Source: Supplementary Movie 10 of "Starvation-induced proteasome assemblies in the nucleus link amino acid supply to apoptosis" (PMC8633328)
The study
The authors deprive cultured mammalian cells of nutrients, follow where proteasome components are in the cell, and test what a proteasome shuttling factor, RAD23B, does. RAD23B has a ubiquitin-like domain, two ubiquitin-binding domains and disordered stretches between them.

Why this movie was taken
It is part of the test-tube work on RAD23B alone; there are no cells in it. Human RAD23B, made in bacteria and purified, was mixed with the crowding agent Ficoll 400. In the methods, equal volumes of His-tagged protein and 300 mg/ml Ficoll are mixed at room temperature in 50 mM HEPES pH 7.2, 100 mM NaCl, and placed on a glass slide in a chamber made with overlapping coverslips so that liquid can move. Single panel, transmitted light microscopy, no fluorescent marker; the colours are not reporters. The rounded objects are RAD23B bodies formed in this mixture. Frame interval, total duration and scale are not given.

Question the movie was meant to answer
How do RAD23B bodies in a crowded solution behave over time, alone and relative to each other?

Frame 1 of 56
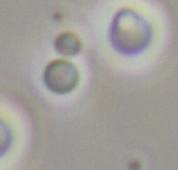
RAD23B has already separated from the crowded solution into dense bodies, and what remains to be learned is whether those bodies are liquid. In cells, Rad23 proteins ferry ubiquitinated proteins: the UBL domain docks on the proteasome while the two UBA domains hold ubiquitin chains (PMC2267792). Here RAD23B has neither partner. Ficoll takes up volume and favours protein-protein contact, so the bodies are probably held together by many weak, short-lived contacts of RAD23B with itself. In the close relative HHR23A, UBL and UBA domains bind each other dynamically within one molecule, and that protein does not dimerize (PMC2267792); that they link neighbouring RAD23B molecules here, helped by the flexible linkers, is a guess.

The bodies stand out unlabelled because concentrated protein refracts light more than the surrounding solution. Two neighbours of unequal size are nearly circular, as expected if surface tension minimises their area, although a round outline alone does not exclude a gel that set after rounding up. They lie almost in contact but keep separate outlines, with a narrow gap still between them. A larger body nearby is slightly egg-shaped; it may be relaxing after an earlier merger, be deformed by flow or the glass, or simply sit at another focal depth. If the bodies are liquid, touching pairs should fuse and round up into one; solid ones would stick and keep their shapes.

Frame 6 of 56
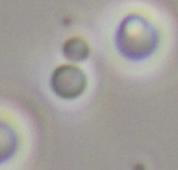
The RAD23B bodies are being carried along by the liquid, and none has fused yet. All of them drift the same way, as expected in a chamber built to let liquid move, though a shifting slide could contribute to the shared part. The distances travelled differ: the near-touching pair moves somewhat farther than the two large bodies, and the small bodies differ among themselves. Bodies probably sit at different depths in a flow that slows toward the glass, so flow can change which bodies meet.

Within the pair, the smaller body slips only slightly ahead of its partner, and the gap between them does not measurably narrow. Both stay round and keep their size. Without contact between their surfaces, their failure to merge says nothing yet against liquidity; a thin film of Ficoll solution probably still separates them. The large body keeps its egg shape, so rapid relaxation after a merger looks less likely, though slow relaxation remains possible.

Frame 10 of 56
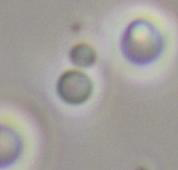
The RAD23B bodies are still being carried passively by the flow, and no contact or fusion follows. The near-touching pair travels almost as one unit: its smaller member gains only a sliver sideways, so the line joining the two turns very slightly, while the gap stays open. Being at similar depths in the same current would explain this. A weak link across the gap is possible, but nothing here requires one.

The pair gains slightly on the large egg-shaped body. The tiny body just upstream of the pair moves farthest and another tiny one far from it moves least, so size alone does not set speed; this fits the earlier idea of a flow that varies with depth.

No body measurably grows or shrinks, so protein exchange between them is too slow to show here. The egg-shaped body does not round up, and any turning is at most a few degrees. Liquidity remains untested until two surfaces meet.

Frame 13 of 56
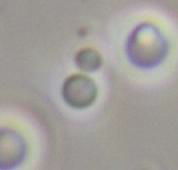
The RAD23B bodies continue to ride the current with no merger. The smaller member of the pair again moves slightly farther than its partner, so the line joining them keeps turning a little. Their rims may be a sliver closer, but that is within the blur of their edges, and a pale gap remains. No neck forms between them and neither bulges toward the other, so there is no sign yet of a fluid bridge joining their protein-rich interiors. The smaller body is probably in slightly faster liquid and being sheared past its neighbour; slow drainage of the film between them would eventually allow contact, but is only a guess here.

The tiny body upstream of the pair moves barely farther than the pair's smaller member and mostly sideways, so the distance between them hardly changes.

The egg-shaped body keeps its size and shows no clear relaxation. Compared with the first frames its outline has turned by roughly ten to twenty degrees, so it may be tumbling slowly in the current, although a changing focus or place in the field could also shift its apparent shape.

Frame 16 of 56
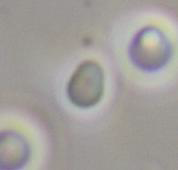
The two neighbouring RAD23B bodies have fused, the first direct evidence here that they are liquid. They stayed separate until the frame just before this one, then within a single frame interval became one smooth, egg-shaped body with no gap, internal boundary or pinched waist. Its narrower end lies where the smaller partner was, and the whole is already about a fifth shorter than the pair was end to end.

The Ficoll-rich film between them probably thinned until it ruptured, letting the protein phases connect. Surface tension would then widen the bridge and pull in the ends, while RAD23B molecules flow past one another by breaking and remaking weak contacts. A set gel would have kept the two outlines. The long wait followed by fast merging suggests that film drainage, not the bodies' viscosity, was limiting.

The tiny upstream body lurches toward the fusing pair in the same interval, several times its usual step, while the large neighbour drifts at its ordinary pace. It follows the retracting end by about half that end's travel, so the collapsing drop probably drags the surrounding liquid along, and the tiny body must then lie near its depth. It remains separate.

Such quick reshaping makes simple post-merger relaxation unlikely for the neighbouring egg-shaped body, if its material is the same.

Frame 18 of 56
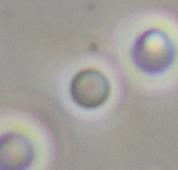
The merged RAD23B body finishes relaxing into a near-perfect circle within two frame intervals, as a liquid drop under surface tension should. Its length falls from about a third greater than its width to under a tenth, then to essentially equal. Most rounding comes in the first interval and the remainder in the next, probably because the driving curvature differences fade as the drop nears a sphere.

The body widens as it shortens, and the final sphere roughly matches the volume of the earlier egg shape, so RAD23B was redistributed rather than visibly lost. Its molecules must exchange neighbours readily, with no lasting elastic network holding the old form. In other condensates the fusion time grows with drop size and with viscosity relative to surface tension, and also depends on how fast internal stress relaxes (PMC8514506); without scale or timing none of these can be estimated.

The tiny upstream body still moves faster than its surroundings, but less so than at the moment of fusion, as expected if the last of the retraction is still pulling liquid after it. The drop's end draws in faster, so the gap between them widens. The large neighbour stays egg-shaped, so a simple liquid drop freshly merged does not explain it; a stiffer body, or an optical effect of depth, is likelier.

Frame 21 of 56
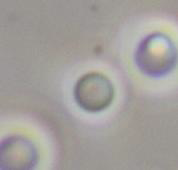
The merged RAD23B drop has reached its resting shape. It stays circular and holds the same diameter within edge blur, so surface tension has no elongation left to remove. There is no overshoot or wobble, as expected where viscosity damps motion at this tiny scale. Nor does any seam or second lobe reappear, so the current is too gentle to deform or split the drop visibly. The stable size also argues against measurable loss of protein to the solution over this short interval.

The drop and its neighbours otherwise just drift together. The tiny upstream body has lost its burst of speed now that the drop has stopped retracting, which supports the idea that the collapse was pulling liquid after it. It travels at about the drop's pace, more sideways than toward it, and their gap widens slightly. The large egg-shaped body keeps its outline and remains well separated, so a second fusion is not under way.

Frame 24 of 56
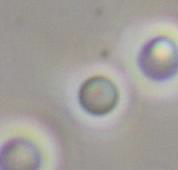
The RAD23B drops ride the current with no new contact, fusion or change of form. The merged drop keeps its diameter and circular outline within edge blur, so it stays at rest as a single liquid body with no visible shedding or uptake of protein. The large egg-shaped neighbour also holds its form. The gap between the two narrows only by about the uncertainty of their edges, so nothing yet points to a second merger.

The tiny upstream body again outpaces the merged drop, mostly sideways across its upstream side and toward the egg-shaped body, while barely closing on the drop itself. The matched pace I noted last time was therefore temporary. It probably lies in a faster layer of liquid, with some Brownian jitter added, since so small a body is easily jostled by thermal motion. Whether it can meet either large drop depends on their relative depths, which this view does not resolve.

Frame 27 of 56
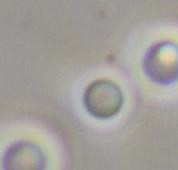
The merged RAD23B drop shows no further change of state: it drifts with the liquid, circular and unchanged in diameter within edge blur. With its surface area already minimal for its volume, a liquid drop has no reason to change shape unless it meets another or exchanges protein with the solution, and neither is visible. Its gap to the large egg-shaped neighbour is also essentially constant, so the slight narrowing I noted last time has not developed into an approach. That neighbour is now leaving the field, so its full outline can no longer be judged.

The tiny upstream body keeps outpacing the merged drop, sliding mainly sideways toward the large neighbour while barely closing on the drop. Because this offset persists in one direction, a faster layer of liquid explains it better than Brownian jitter. The more distant tiny body beyond it again lags behind everything else, which still fits flow that differs with depth.

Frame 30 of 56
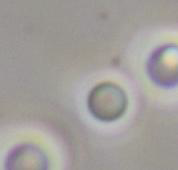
The RAD23B drops stay in the same state: the merged drop keeps its circular outline and diameter within edge blur while the current carries it along. It and the large neighbour, now partly out of view, move by nearly the same amount, so the gap between them stays constant. With no contact, their surfaces have no chance to join, and the lack of a second fusion does not count against liquidity.

The tiny upstream body again travels farthest. It now gains a little on the merged drop as well as edging sideways toward the large neighbour, but the closing on the drop is barely above edge blur, and a clear gap remains. The more distant tiny body again lags well behind. These persistent differences still favour flow layered by depth over random jostling. Neither the merged drop nor the tiny body visibly grows or shrinks, so any protein transfer between them through the solution remains too slow to detect here.

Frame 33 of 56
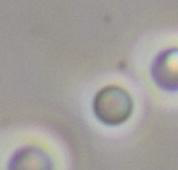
The RAD23B drops remain in the same liquid resting state, with no new contact, fusion or splitting. The merged drop stays circular with an unchanged diameter, so it neither visibly loses protein nor is stretched by the current. Its gap to the large neighbour that is leaving the field changes little in this step, but since the drop came to rest it has narrowed by about a tenth. The two are therefore approaching very slowly, as slightly different flow speeds would produce, and remain far from contact.

The tiny upstream body again moves slightly farther than the merged drop, but the difference is almost all sideways, toward the large neighbour. It has not come measurably nearer to the drop, so the slight closing I noted last time has not continued.

The other large body, on the drop's far side, lags and is being left behind. Two bodies of broadly similar size thus travel at different speeds, which supports position in a layered flow, rather than size alone, as the control. Flow can separate drops as well as bring them together, so the chance of fusion depends on transport as well as liquidity.

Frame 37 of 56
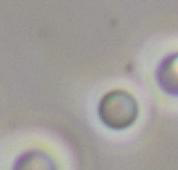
The merged RAD23B drop stays in its resting liquid state, circular and unchanged in diameter within edge blur, and no new contact or fusion occurs. The large neighbour leaving the field moves by the same amount, so their gap remains open.

The tiny upstream body slides farther toward that neighbour, but it advances less than the drop along the line between them, so its distance from the drop grows slightly. It is now passing the drop rather than catching it up.

Two earlier differences have also faded: the large body on the drop's far side now almost keeps pace, and the distant tiny body that had lagged travels at least as far as the drop. My reading of a steady layered flow was therefore too simple. The current probably varies over time as well as with depth, and Brownian motion may contribute for the smallest bodies. Fusion would still require transport to bring two surfaces together at the same depth.

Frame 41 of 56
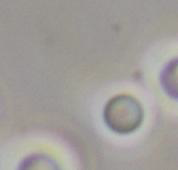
The merged RAD23B drop stays in its resting liquid state, with a circular outline and a diameter unchanged within edge blur, and no surfaces meet. Its gap to the large neighbour leaving the field narrows in this step only by about the uncertainty of their rims. Over many frames that small closing adds up to a slow approach, but the gap is still most of its original width and a second fusion is not imminent.

The tiny upstream body again travels farther than either, and now edges nearer to both the neighbour and the merged drop. That weakens my last reading that it was simply passing the drop: their separation widens and narrows as relative motion changes. A clear gap remains, and any difference in depth is still unresolved.

The distant tiny body moves about as far along the current as its neighbours but much less sideways. For so small a body, Brownian motion on top of a varying flow is a plausible cause. Nothing suggests that the RAD23B bodies attract one another across the solution; transport still seems to set their spacing.

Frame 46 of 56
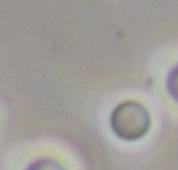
The merged RAD23B drop stays in its resting liquid state, circular and the same diameter within edge blur, and no new contact or fusion occurs. It and the large neighbour leaving the field move almost equally, so their gap stays open.

The tiny upstream body continues toward that neighbour, travelling nearly twice as far sideways as either large drop. Its gap to the neighbour's rim shrinks by about a fifth, while its distance from the merged drop grows slightly, so its approach to that drop last time has not continued. It does not deform or visibly join the neighbour, and a difference in depth could still let it pass above or below.

The distant tiny body again keeps pace along the current but lags sideways. Because this lag has now persisted, my Brownian explanation looks weaker; the two tiny bodies more likely sit in liquid layers moving in slightly different directions. Transport, rather than visible attraction, probably still sets which RAD23B bodies can meet.

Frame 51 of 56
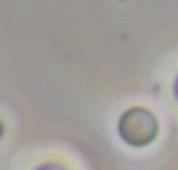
The merged RAD23B drop stays in its resting liquid state, circular and the same diameter within edge blur, and no surfaces meet. What changes is the transport. The tiny upstream body no longer gains on the large neighbour leaving the field: the two now move almost equally, so the gap that had been shrinking stays constant, and the tiny body draws no nearer to the drop beyond edge blur. A steady pull between them would probably have kept closing that gap, so the pause fits a varying current better than attraction.

Speeds again differ among the bodies. Another RAD23B body is entering at the upstream edge of the field and, like a faint tiny one near that side, travels farther than the merged drop. The large body on the drop's far side and the distant tiny body both lag. Differences in depth or local flow probably explain this, and the newcomer could bring new encounters, though its depth is unknown.

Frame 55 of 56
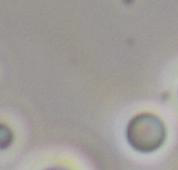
The merged RAD23B drop remains a stable liquid body, circular and unchanged in diameter within edge blur, with no new contact or fusion. The newcomer has drifted farther into the field, and its visible part has a smooth, rounded rim. It moves faster than the merged drop and gains on the large body on the drop's far side, but their gap is still wide and their depths are unknown. A second, smaller body is now entering at the upstream edge, behind the distant tiny one, so the current keeps delivering new bodies. The large neighbour has almost left, so its spacing from the tiny upstream body can no longer be judged.

The faint tiny body now only keeps pace with the drop, so its earlier lead did not last; this again fits a current that varies in time and depth.

Overall, one observed fusion followed by rapid rounding is good evidence that RAD23B forms liquid drops in Ficoll without ubiquitin or proteasomes. Transport probably limits encounters, but this movie cannot show which RAD23B contacts hold the drops together or how they behave in cells.

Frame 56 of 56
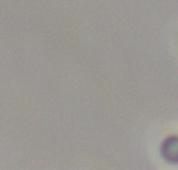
No change in the RAD23B drops themselves can be read across this last interval, because the observed population has been replaced. The merged drop, the newcomer and every tiny body disappear together, while a single partly visible body now lies at the edge of otherwise nearly empty solution. Earlier drift was far slower, so a cut in the recording or a sudden shift of the slide or liquid is the likely explanation. Simultaneous dissolution is much less likely, since the merged drop was stable until the previous frame.

The visible body is only about three quarters of the merged drop's diameter, but it need not be the same drop and so does not show shrinkage. Its rounded rim fits a RAD23B drop, though roundness alone cannot show that it is liquid. The evidence for liquidity still rests on the one tracked fusion and the quick rounding that followed; this frame adds no second test.

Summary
RAD23B alone, crowded by Ficoll, has condensed into dense drops, probably held by many weak, reversible contacts between RAD23B molecules; a role for UBL and UBA domains is plausible but not shown here. Only frame numbers are available as times. In frames 1–15 the current carries the bodies along, and two near-touching neighbours stay round and separate. Between frames 15 and 16 they coalesce into one smooth egg shape without a visible seam, and a tiny body just upstream lurches after the retracting end, probably dragged by the liquid the collapse sets moving. By frame 18 the merged body has become a circle, as expected when surface tension drives a viscous liquid to its smallest area. From frame 18 to 55 the merged drop keeps its diameter and outline while drifting. Other bodies move at varying relative speeds, which fits a current that differs with depth and time. The drop and its large neighbour come together only very slowly, new bodies enter from upstream, and no second fusion occurs. At frame 56 the tracked population is abruptly replaced, probably by a cut or sudden shift.

The large neighbour keeps a mildly egg-shaped outline while it can be seen whole, but that outline turns slowly, by about twenty degrees or more between frames 1 and 19.

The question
Alone, RAD23B bodies drift, and small and medium ones keep a stable size and round outline. When two meet, they can fuse and relax into a single sphere, so they behave as liquid drops. The movie answers this clearly for one pair: frames 1–15 show separate bodies, frame 16 the fusion, frames 16–18 the rounding, and frames 18–55 the stable product. For the population the answer is partial, because there is one event and no time or length scale, so viscosity and surface tension cannot be estimated. It does not show which contacts hold the drops together, molecular exchange with the solution, later hardening, or behaviour in cells.

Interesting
1. The fused drop's diameter matches the sum of the two parents' volumes, treated as spheres, to about two percent, within edge blur. RAD23B probably kept its density and the drops were not flattened on glass. I am fairly confident. Test: calibrated 3D or quantitative phase imaging through fusion.

2. The pair stayed almost touching for 15 frames, its gap narrowing little if at all, then merged within one interval. Drainage of the Ficoll film, or charge repulsion at the surfaces, may limit fusion more than drop viscosity. Confidence is moderate, since a depth offset could also delay contact. Test: bring drops together with optical tweezers while varying Ficoll and salt.

3. The large neighbour stays slightly egg-shaped and slowly turns over frames 1–19, while the fused drop rounded in two intervals. Its slightly larger size alone would not explain this if the material is the same; it may be stiffer or aged, and tumbling in the flow. Confidence is low, because focus, depth or place in the field could change its outline. Test: FRAP and fusion times against drop age and size.

4. The tiny upstream body moved several times its usual step only while the pair collapsed, covering about half the distance of the retracting end. Fusion thus probably stirs the surrounding liquid and could draw in nearby bodies. Confidence is moderate, from one event. Test: track tracer beads around fusing drops.

